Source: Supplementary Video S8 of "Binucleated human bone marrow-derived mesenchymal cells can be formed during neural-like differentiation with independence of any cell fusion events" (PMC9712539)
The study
The authors culture mesenchymal stromal cells from the bone marrow of healthy human donors (passage 3-4), place them in a neural induction medium (retinoic acid, dibutyryl cAMP, BDNF, GDNF and IGF-1), and follow cell shape and the nucleus by live imaging.

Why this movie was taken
It is one of a series following the nuclei of individual living cells after induction. Cells were electroporated with histone H2B-GFP one day before neural differentiation; green reports chromatin, so it marks the nucleus. Not every cell is labelled. Single panel: green fluorescence over a grey transmitted-light (phase-contrast) image, widefield microscope. A white pointer is overlaid in the first frame. Cells were grown on collagen IV in a gridded imaging dish. Images were taken every 30 min within the first 71 h after induction medium was added; the exact start and end of this clip are not given. No clock or scale bar is visible in the frames supplied, and many video frames are repeats.

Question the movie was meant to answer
What, if anything, happens to the shape and position of the labelled nucleus within the cell over time in induction medium?

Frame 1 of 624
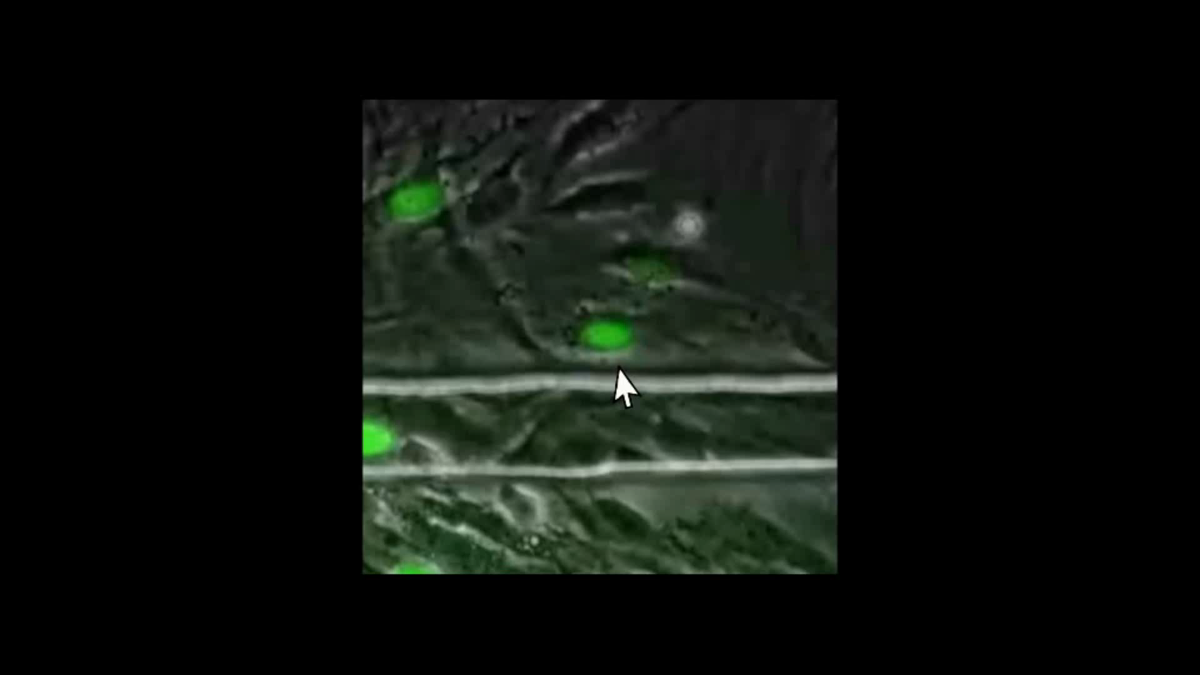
These are human bone-marrow mesenchymal stromal cells, adherent fibroblast-like cells that grip collagen IV through integrins and pull on it with actomyosin stress fibres. In adherent cells generally, actin and microtubules connect to the nuclear envelope through LINC complexes, while lamins and chromatin resist deformation, so nuclear shape and position reflect the balance of forces in the cytoplasm. H2B-GFP is built into nucleosomes and therefore outlines the chromatin itself. The induction medium could shift that balance: dibutyryl cAMP activates PKA, which in many cells dampens RhoA-driven contractility, and retinoic acid alters transcription through nuclear receptors. The movie asks whether the nucleus then moves or changes shape.

At the start, the pointed-out cell has a single, smooth, oval nucleus with fairly even H2B-GFP and no condensed chromosomes or fragments, which fits an intact interphase nucleus. Its neighbours' labelled nuclei are similarly oval where fully visible; one is much dimmer, probably because it took up or expresses less plasmid. Most cells look flat and spread, with low-contrast bodies and indistinct borders, though slight defocus could hide some bright rims, so the pointed-out nucleus cannot yet be placed precisely within its cell. The etched grid lines beside it give a fixed reference for later movement.

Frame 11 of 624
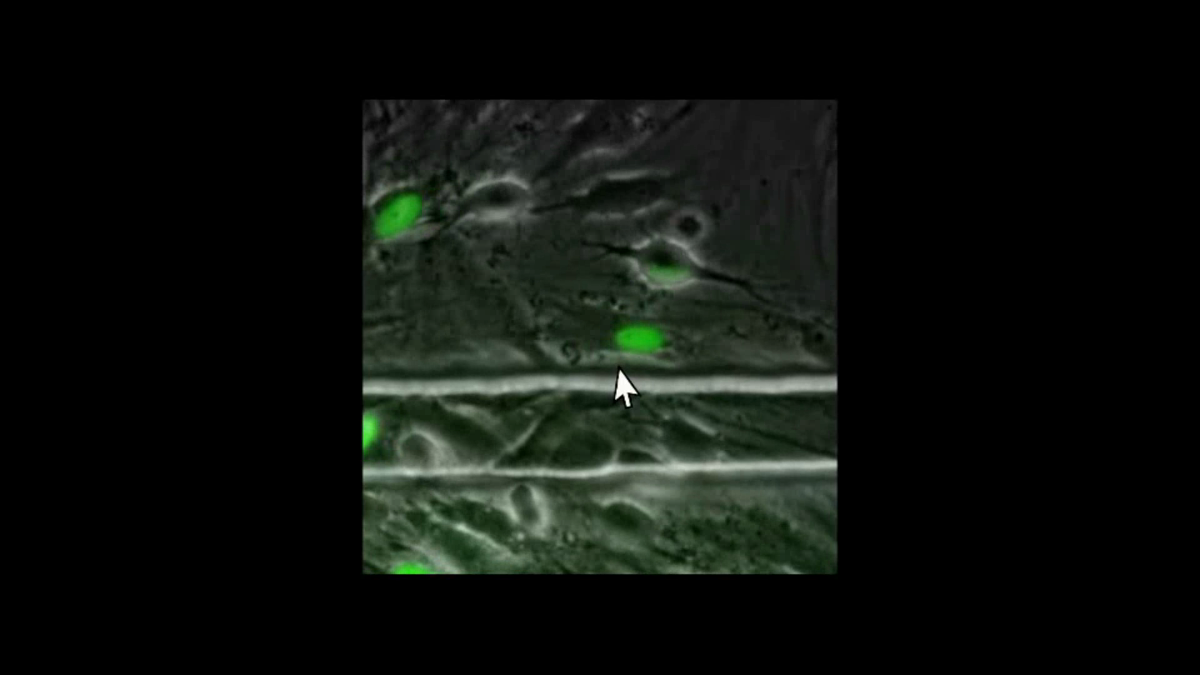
Some cells are drawing their cytoplasm into a compact body while staying anchored by thin arms. The dimly labelled cell above the pointed-out one now has a thick, bright-rimmed body with tapering processes on opposite sides, and an unlabelled neighbour has also become compact. Retraction probably leaves these arms behind where adhesions hold, as when PKA lowers RhoA activity and stress fibres dissolve; outgrowth is possible, but one arm follows an extension already faintly visible. Sharper focus than in the opening image may account for part of the new bright rim.

In the dim cell, H2B-GFP now lies in a cap along one side of the body, suggesting an off-centre nucleus, though the thickened cytoplasm may hide part of it. The pointed-out nucleus has shifted over half its length along the fixed grid line, yet stays oval, so it moved without obvious deformation. Its cell border remains unclear, leaving open whether the nucleus moved within the cell or with it. The labelled nucleus farther off has also shifted and turned.

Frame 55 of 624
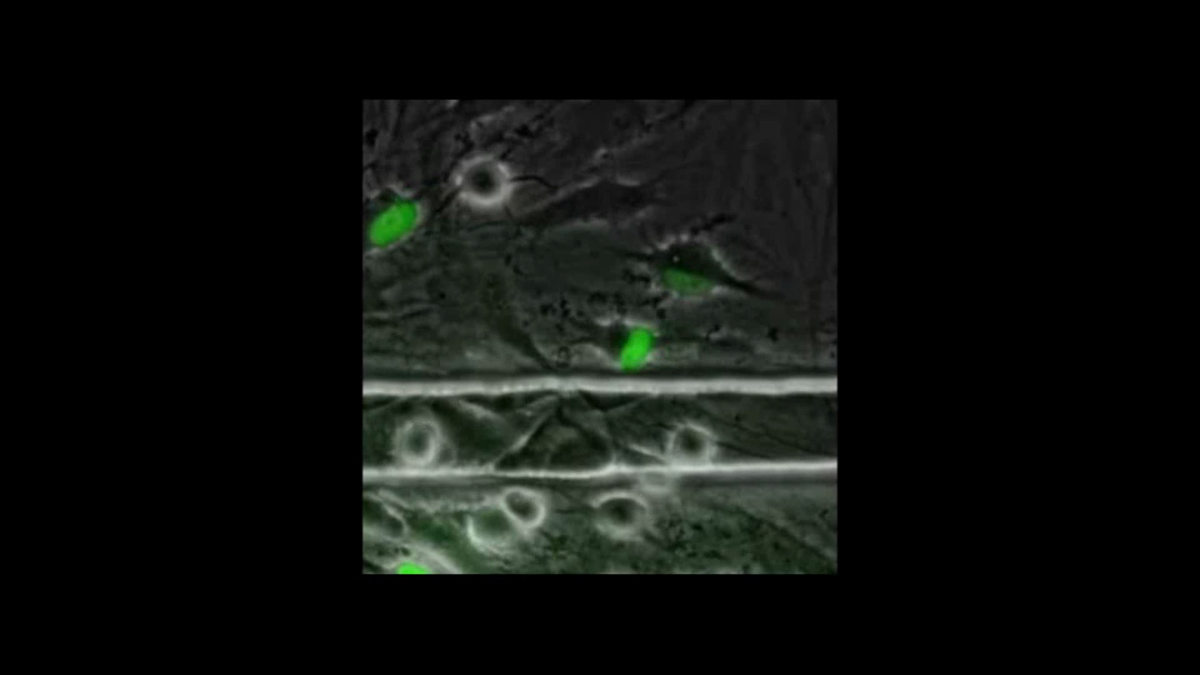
The pointed-out cell now draws in its cytoplasm, and its nucleus turns as it does so. For most of the interval the nucleus drifts only slightly and stays oval, at one end of a dark, low body of cytoplasm. That body then shortens and gains bright edges, and the nucleus tilts and quickly swings through roughly 60 degrees. It ends up against one margin, lying across the compact cytoplasm, straighter-sided but almost unchanged in width and projected area, so it turns before it is visibly squeezed. With its border now visible, the nucleus is clearly off-centre in its cell. H2B-GFP remains even, so nothing suggests mitosis or chromatin fragmentation. Retraction probably made forces on the nucleus uneven, whether through actomyosin, microtubule motors or simple crowding; the frames cannot separate these.

Several unlabelled neighbours have rounded up, one keeping a thin process. The dim cell instead loses its bright rim and broadens, so compaction can partly reverse. Its nucleus still lies to one side, which strengthens the earlier reading of an off-centre nucleus.

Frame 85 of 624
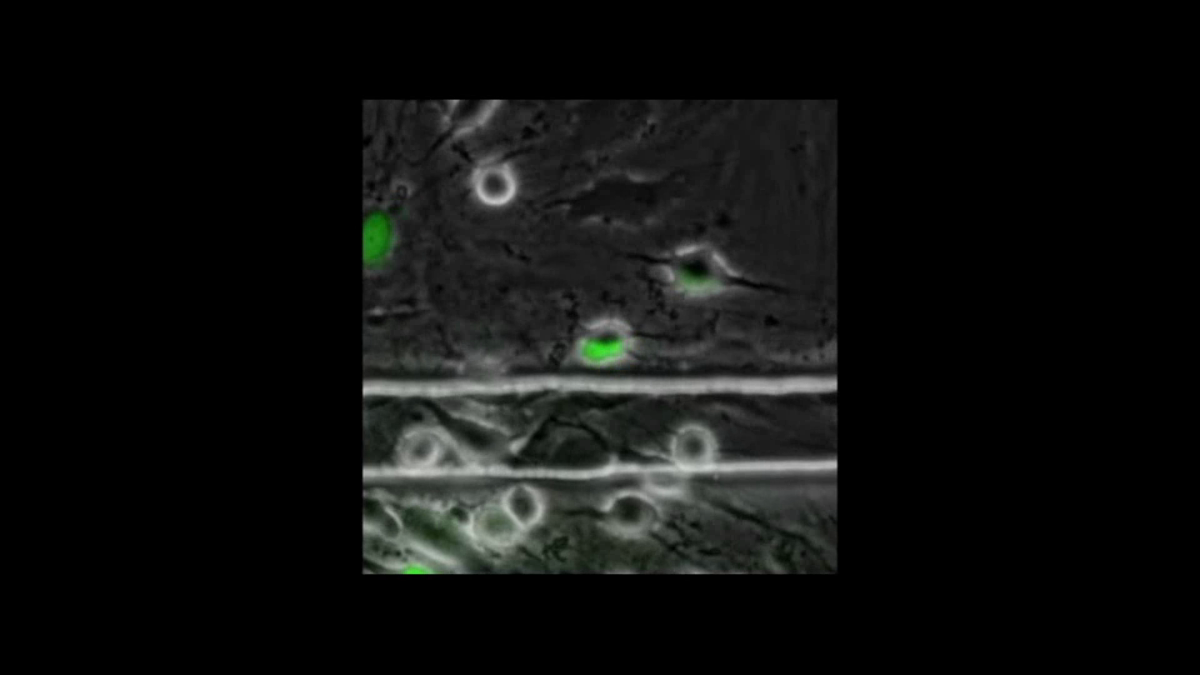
The pointed-out cell has rounded into a compact, bright-rimmed body, and its nucleus has shrunk in outline, moved around the edge and become indented. The nucleus first narrows and hollows on the side facing the dark central cytoplasm, losing roughly a third to two-fifths of its projected area, then curves into a crescent as it swings from one flank to the margin nearest the grid line, where it ends almost parallel to that line. In mouse mesenchymal stem cells the nuclear outline shrinks with the cell outline, and stress fibres help compress the nucleus (PMC4177564), so a flattened nucleus probably becomes taller here as the cell lets go. H2B-GFP stays in one piece, so division or fragmentation is not evident. The hollow persists as the nucleus turns, which favours real bending, although a tilted nucleus or overlying cytoplasm could exaggerate it.

The dense cytoplasm, perhaps with the centrosome and its microtubules, probably presses into a nucleus no longer held flat by a spread cell. Rotation of the whole cell could contribute to the swing.

The dim cell compacts again, its nucleus still in a marginal cap. The farther labelled nucleus also turns but stays oval, so turning alone need not indent a nucleus.

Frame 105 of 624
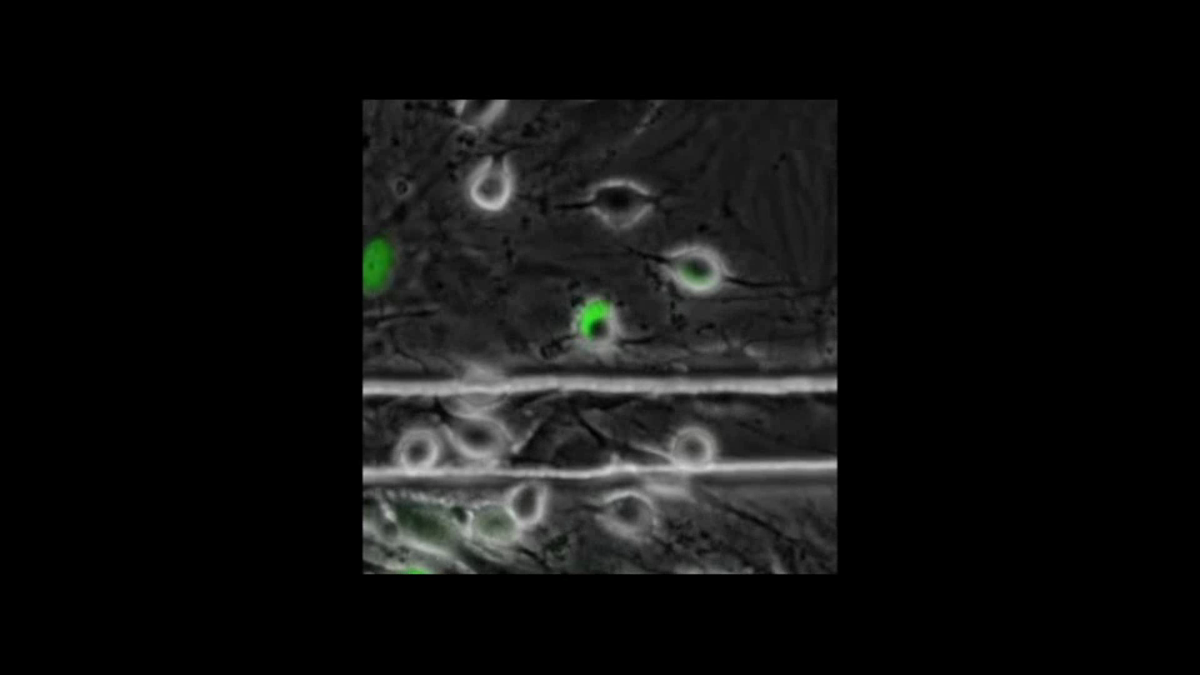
The pointed-out nucleus keeps circling within its rounded cell and bends more tightly around the dark cytoplasm. It leaves the margin nearest the grid line for the flank opposite a thin anchored process, stands nearly upright there, then arches over the far side. Its hollow faces the dark centre throughout, strengthening the case for real bending. That process barely moves during roughly a third of a turn or more, making rigid rotation of the whole cell less likely than I suggested, though the body also shifts away from the grid line and could roll. In other cells dynein pulling on microtubules rotates nuclei, which is plausible here but untested. H2B-GFP stays in one piece.

An unlabelled neighbour abruptly contracts from a flat sheet to a bright-rimmed spindle with two arms, one along an earlier extension, again favouring retraction. The dim cell rounds further, keeping its arms and off-centre nucleus. The farther nucleus drifts but stays oval.

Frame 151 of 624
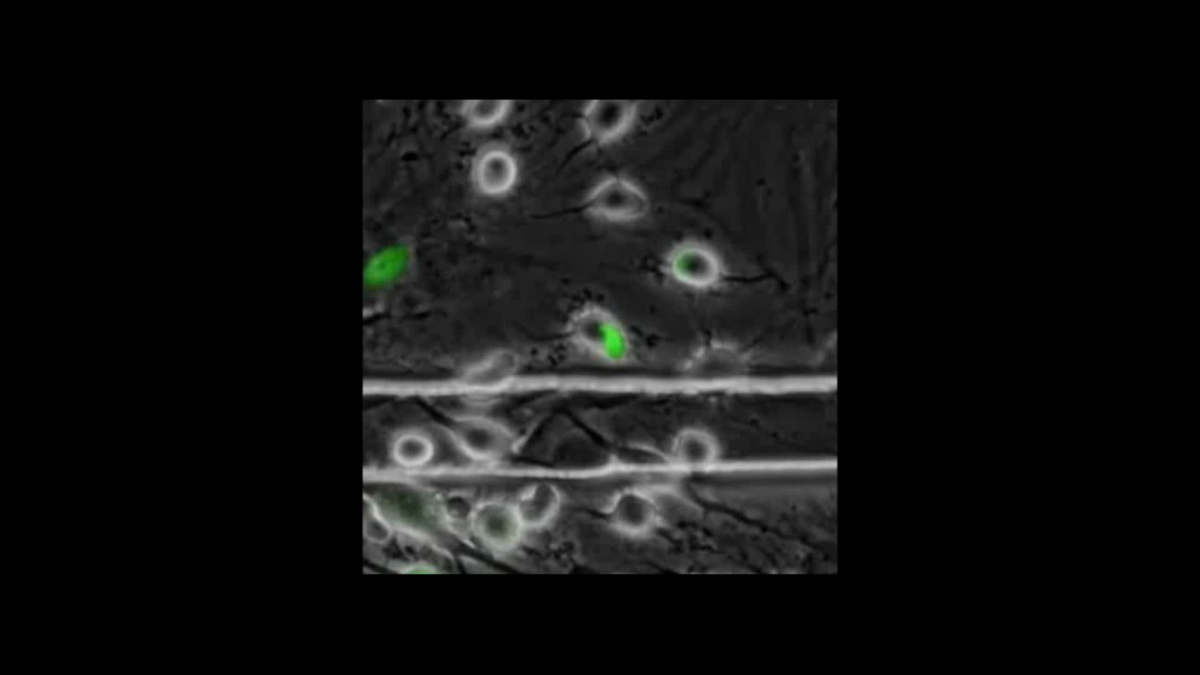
The pointed-out nucleus continues around its rounded cell in the same direction as before, then slows sharply. It passes over the dark cytoplasm and down the opposite flank, completing roughly three-quarters of a circuit since it lay nearest the grid line. Its hollow faces the dark centre during the sweep, while the cell shifts only modestly. Such persistence suggests a sustained torque, perhaps from dynein on microtubules, rather than random jostling, though cell rolling remains possible.

The nucleus then stays near one end as the cell lengthens. It keeps its width and most of its bend, the hollow shallowing only at the end, so the indentation outlasts the pause in movement. H2B-GFP remains one piece.

The dim cell's nuclear cap also shifts from one margin to an adjacent one, so repositioning is not unique to the pointed-out cell. That cell loses one arm, leaving beaded material, and an unlabelled spindle cell goes from two clear arms to one, probably through failing adhesions. More neighbours compact. The farther nucleus turns but stays oval.

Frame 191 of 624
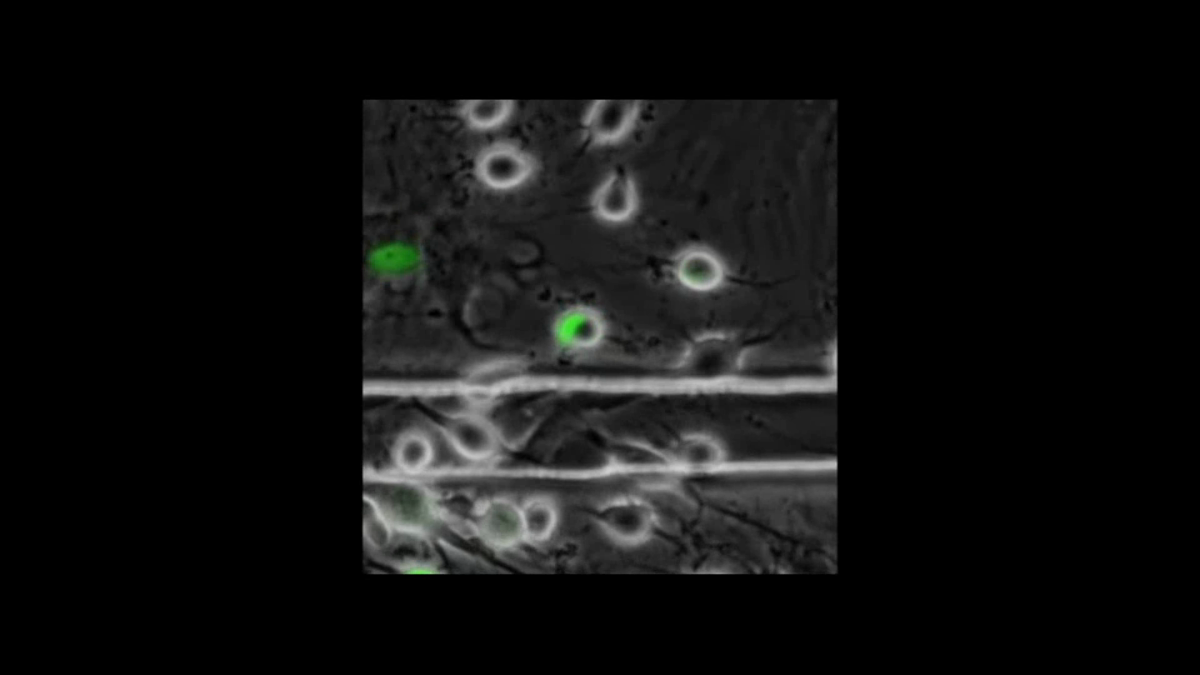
The pointed-out cell gives up its elongated shape and rounds again, and its nucleus resumes moving around the dark cytoplasm. The nucleus first slides from the end of the cell to the margin nearest the grid line, continuing its earlier direction. It then jumps to the opposite side, where it appears broad and overlaps the centre, before settling back on one flank as a crescent hollowed toward the dark cytoplasm. That return weakens my earlier idea of a steady torque in one direction; reversal, passage above or below the cytoplasm, or cell rolling could all explain it. Renewed hollowing as the cell rounds supports a reversible bend imposed by crowding, with H2B-GFP still in one piece.

The dim cell's nucleus shifts more centrally. The unlabelled spindle cell rounds, loses its long arm, then becomes a teardrop with a short process at a new site while its body barely moves. This is probably outgrowth, so retraction alone does not explain all processes. The farther nucleus turns again, still oval.

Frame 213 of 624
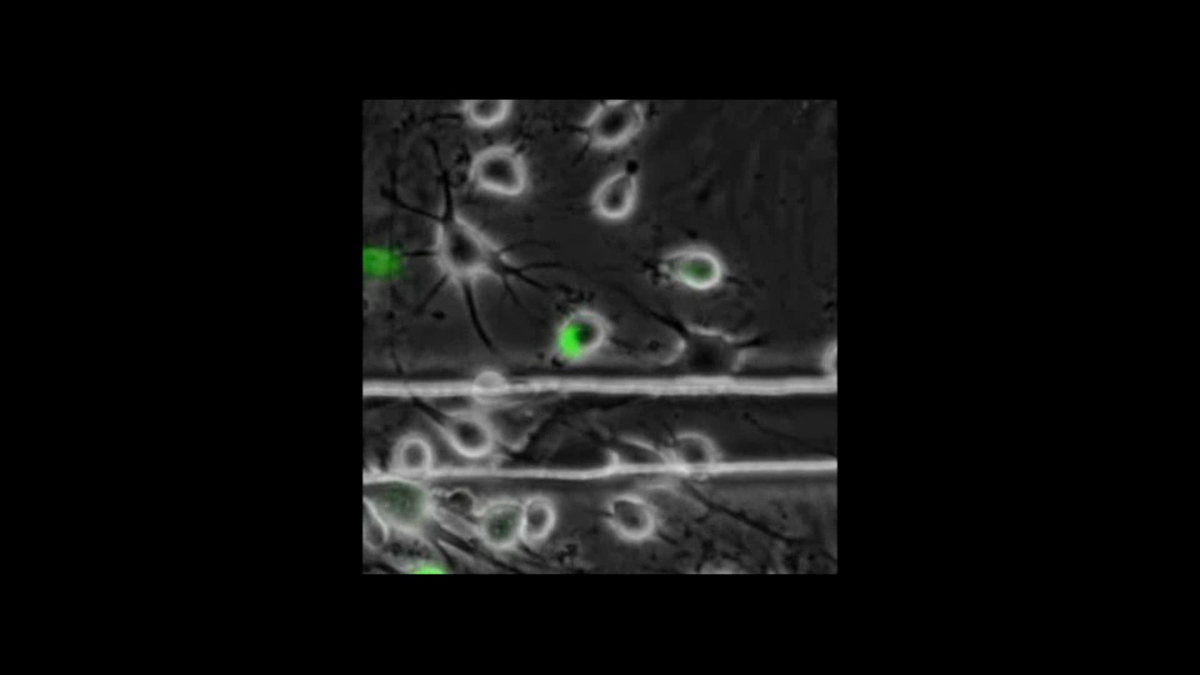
An unlabelled flat cell collapses into a many-armed, neuron-like shape, and it does so mainly by pulling in its sheet. Rounded notches first scallop its margin, then deepen until dark strands remain between them, and the centre gathers into a bright-rimmed body. Branches and loops mark where cytoplasm held on between the notches; some loops later disappear and arms thin. Loss of actin support around persistent adhesions, as PKA activation can cause, would probably produce this pattern. Yet the cell near the grid line gains a long oblique process, possibly by outgrowth.

The pointed-out nucleus stays on the flank opposite the thin process. It broadens and tilts, then re-forms a crescent slightly nearer the grid line, so large excursions alternate with pauses. H2B-GFP stays in one piece. The dim cell becomes teardrop-shaped with its nucleus toward the rounded end. The farther nucleus lies outside the collapsed body, so it probably belongs to another cell, and drifts partly from view.

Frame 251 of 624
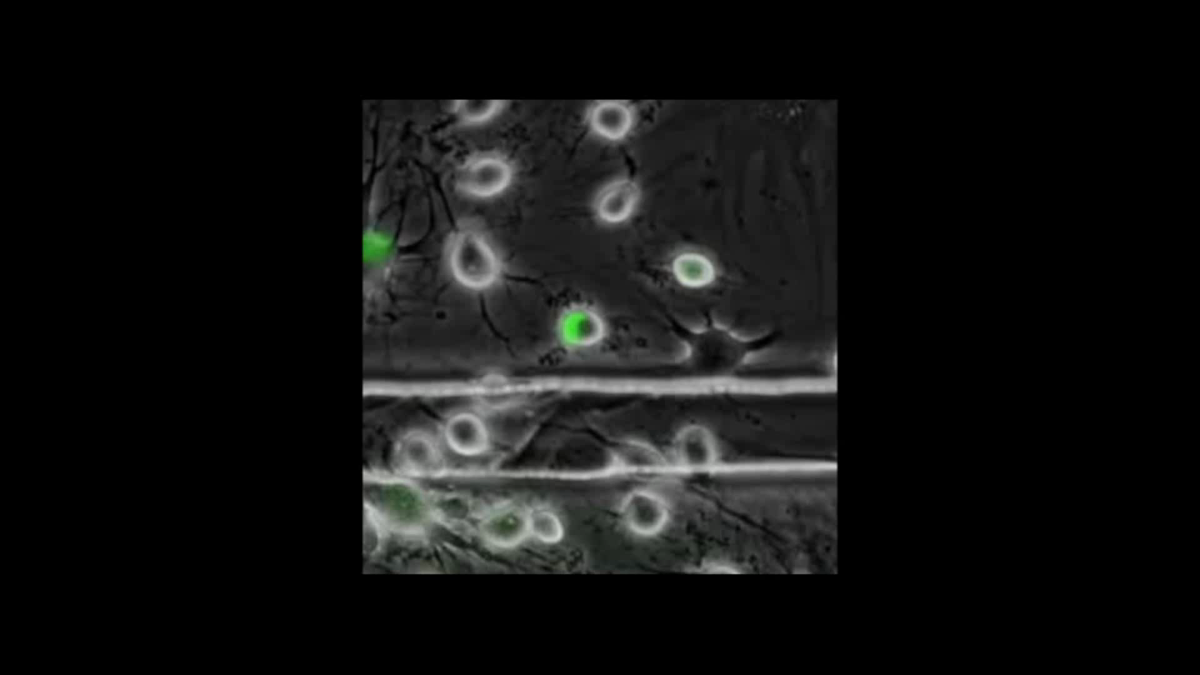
The pointed-out nucleus makes about one full circuit of its rounded cell, so the earlier pause was temporary. It pauses on its starting flank, then takes large steps along the grid-line margin, up the opposite flank and over the far side, before returning as a half-moon. H2B-GFP stays in one piece and hollow toward the dark cytoplasm for much of the sweep. This course appears opposite to the earlier circuit, again arguing against a fixed direction of torque. The thin process breaks into beads as the body becomes nearly circular; losing that anchor makes cell rolling harder to exclude alongside microtubule motors.

The dim cell rounds while its nucleus moves toward the opposite side, then centrally. The branched cell loses most side branches and becomes a bright oval with fewer arms, so branching is transient. Around the farther labelled nucleus, another flat sheet opens into dark strands and loops, probably that cell's own retraction. An unlabelled neighbour extends and withdraws a pale lobe, either a bleb driven by cortical contraction or its unlabelled nucleus pushing out the surface, as moving nuclei do in these induced cells (PMC10848534).

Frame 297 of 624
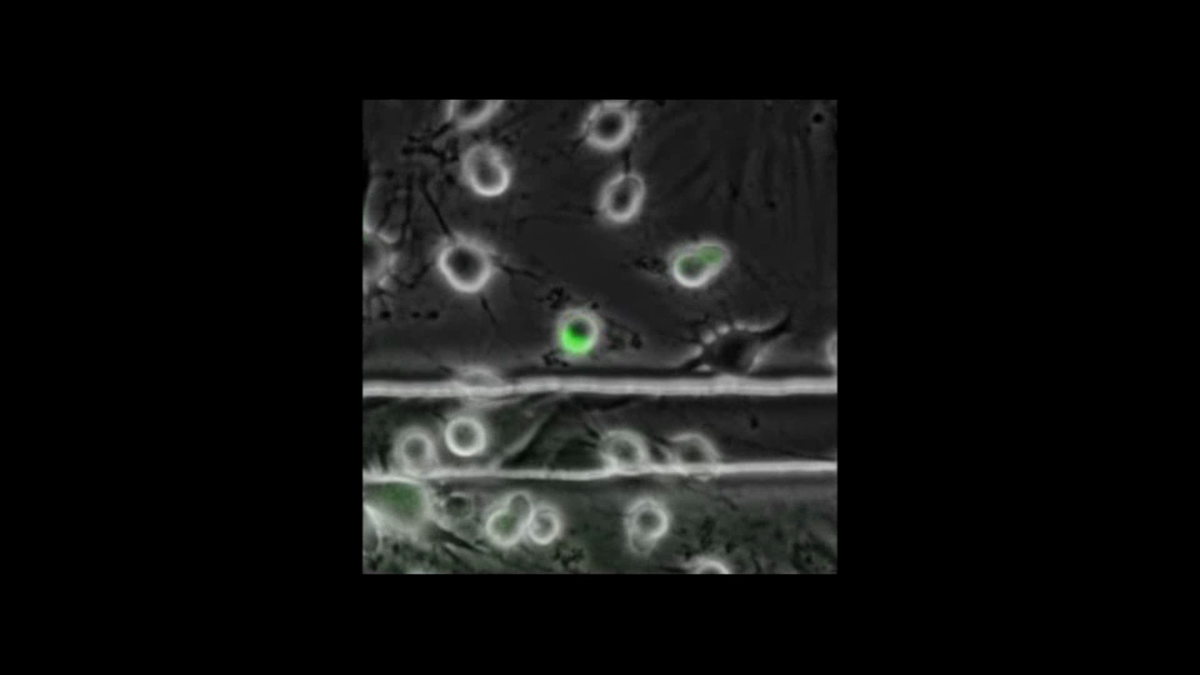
The pointed-out nucleus now swings back and forth rather than circling. It slides from its flank to the margin nearest the grid line, then toward the opposite flank, returns to its starting side and moves again toward the grid line. Its hollow keeps facing the dark cytoplasm, and H2B-GFP stays in one piece. The round body barely shifts, although rolling in place remains possible. Such reversals would fit competing or fluctuating cytoskeletal pulls.

The dim cell pushes out a small bulge, then elongates with its nucleus toward one end. Finally it becomes two-lobed, with most of its H2B-GFP in the new lobe, beside a bright-rimmed ring of cytoplasm. The nucleus has therefore probably pushed into the surface and raised the lobe itself, and no condensed chromosomes suggest division.

Several unlabelled neighbours also form rounded lobes, at least one of which retracts. These may likewise be displaced nuclei, or blebs driven by cortical actomyosin; without a nuclear label they look alike. In confocal images of induced cells like these, nucleus-associated protrusions were almost devoid of actin filaments (PMC10848534). The many-armed cell by the grid line reshapes its arms and scalloped margin but stays flat. The farther nucleus leaves view.

